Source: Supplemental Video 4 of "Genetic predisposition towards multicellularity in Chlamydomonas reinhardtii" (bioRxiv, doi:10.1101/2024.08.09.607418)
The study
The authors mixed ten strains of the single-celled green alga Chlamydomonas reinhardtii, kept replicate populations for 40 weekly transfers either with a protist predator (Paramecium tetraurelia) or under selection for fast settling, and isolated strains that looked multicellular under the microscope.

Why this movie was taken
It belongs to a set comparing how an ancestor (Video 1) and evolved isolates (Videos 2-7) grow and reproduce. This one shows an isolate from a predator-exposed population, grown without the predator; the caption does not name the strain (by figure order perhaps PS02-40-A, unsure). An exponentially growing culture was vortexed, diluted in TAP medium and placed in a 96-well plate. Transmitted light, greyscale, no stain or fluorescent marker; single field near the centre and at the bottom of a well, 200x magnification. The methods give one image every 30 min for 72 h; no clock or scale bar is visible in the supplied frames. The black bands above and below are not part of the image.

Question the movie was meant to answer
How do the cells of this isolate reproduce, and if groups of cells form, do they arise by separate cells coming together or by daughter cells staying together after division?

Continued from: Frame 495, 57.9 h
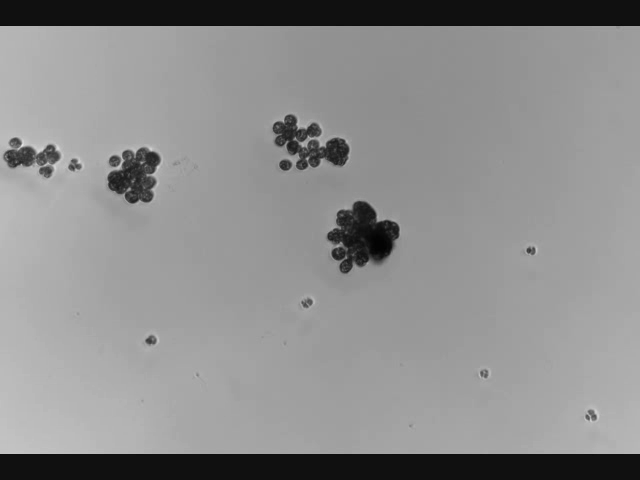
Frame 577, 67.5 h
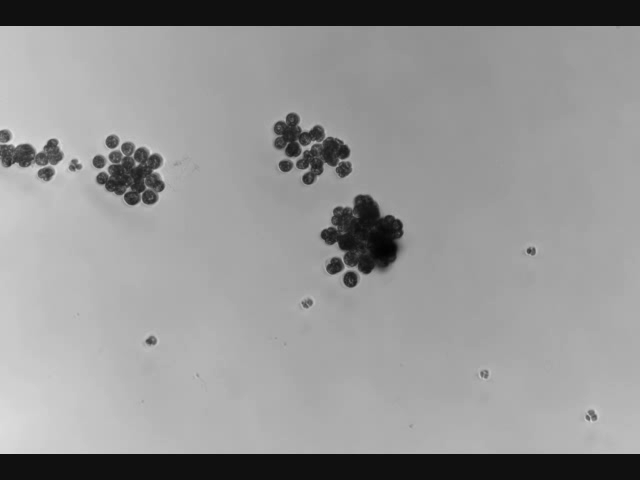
More packets open, and the groups loosen into colonies of rounded cells without dispersing. The compact neighbour, closed until now, bulges at its lower edge by 59.3 h and splits into lobes, one of which stands slightly apart by 67.5 h. The opened founder spreads by roughly a third, mostly after 62.7 h, as cells along its left side move outward across narrow gaps. The central cluster's dark right side becomes knobbed between 65.9 and 67.5 h.

Several cells move outward in one step rather than creeping. Between 59.3 and 59.8 h, an overlapping cell of the upper chain leaves its sisters by about a cell's width and then stays; the local count of about six cells is the same before and after. The founder's left side shows similar steps at about 63 and 65.9 h. A link giving way or a cell's own movement within a soft, transparent matrix fits such jumps better than growth pressure alone.

A cell at the central cluster's lower left becomes notched by about 62 h, with its lobes inside a paler rim. This is probably cleavage within a clear mother wall, although a halo could mimic it. The round cell beside it enlarges without cleaving, so neighbours are out of step. The leftmost row has partly left the field, while the inactive founders stay put. No swimmer is seen, though half-hour intervals could miss one.

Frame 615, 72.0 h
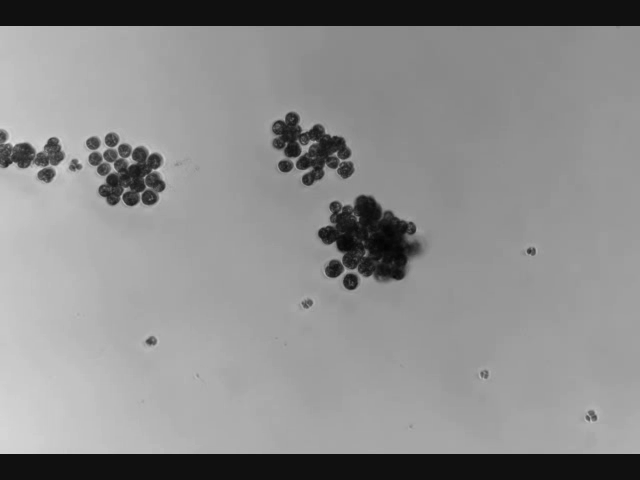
The central cluster's right side opens during these last hours. Small rounded cells emerge at its lower edge by 69.0 h and along its upper right by 69.4 h. They then stay beside their sisters, while a blurred mass next to them shows that the group also extends out of the focal plane. In the upper colony, the remaining dark packet separates into rounded cells over about the same time. Such quick exposure of small cells again suggests that mother walls rupture or are digested after cleavage is complete. At about 71.5 h one cell at the cluster's upper left steps outward but stays close. The cluster's large upper lobe still looks closed.

The opened founder spreads further along its left side between about 68.5 and 69.4 h, as a packet there separates into rounded cells, with gaps but no dispersal, consistent with a soft, transparent matrix. One cell at its edge appears within a single interval. It most likely came from that opening packet, but its path is unseen.

Over 72 h, the visible groups enlarge by retaining daughters, and no outside cell is seen joining. The inactive founders never grew. What binds the daughters, and whether they have working flagella, remains unresolved.

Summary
This isolate grows by multiple fission, in which a cell enlarges and cleaves inside its mother wall, but its daughters mostly stay put after the wall appears to open. One round, subdivided founder grew by about 40% in outline area, opened into lobes between 7.0 and 7.3 h, and cleaved again over the next 6 h. It became about four packets by 13.1 h and a loose colony of at least 20 visible cells by 72 h. Other growing founders followed at their own pace. The upper trio unfolded into a chain between about 26 and 37 h, and one packet abruptly became small rounded cells between 40.1 and 40.8 h, the others between about 47 and 50 h. Similar openings spread through most growing groups after 51 h, and the central cluster's right side opened after 67.5 h. Retained daughters kept enlarging, and some probably divided again. Several cells stepped outward by about a cell's width within one imaging interval and then stayed, suggesting a soft, transparent matrix, though attachment to the floor could contribute. Five founders grew, while six small ones stayed inactive throughout.

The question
The cells reproduce by dividing within packets, and groups enlarge because daughters stay together. The clearest case is the opened founder: a single round outline at 0 h, packets at 13.8 h and a colony at 72 h, with no cell seen joining. The upper chain's rupture, by 40.8 h and still cohesive at 48.8 h, supports this. In the ancestor's movie, by contrast, a cluster of rounded cells was gone by the next image, with only one or two cells left in its place. The answer is clear for how groups grow here, but partial overall. Most founders were already groups at 0 h, so their origin is unseen. Only one free unicell was caught, at about 10.4 and 10.9 h, but fast swimmers could be missed between images, and late in the movie at least one cell appeared at a colony's edge with its path unseen. The upper trio and its neighbour came into contact by growth, which does not show that they adhere. The movie cannot identify what holds daughters together.

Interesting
1. Packets open, yet daughters remain, and some jump a short way without leaving. Hatching may occur late and separately from dispersal, with a persistent matrix holding the daughters. In other predator-evolved lines, cells keep active flagella but cannot leave the shared matrix or wall (PMC5790280), so lost motility need not be the cause. I am fairly sure of the retention, unsure of the cause. Staining walls and matrix, imaging flagella and adding hatching enzyme or gentle shear would separate these causes.

2. Two founders grew into one continuous-looking colony by 72 h. Crowding might therefore produce mixed-lineage groups even without active aggregation; an isolate from an earlier experiment ensnared free swimmers in its matrix (PMC6382799). Contact is clear here, but cohesion and different ancestry are not, since vortexing might have split one clone. Mixing differently labelled lines, then shaking, would test this.

3. Six founders kept their small groups for 72 h without growing. They may be dead or arrested after division, and their cohesion suggests that a persistent wall or matrix needs no ongoing growth. The inactivity is clear, its cause uncertain. Viability stains, recovery in fresh medium and comparison with the ancestor would show whether this is linked to group formation or to handling.

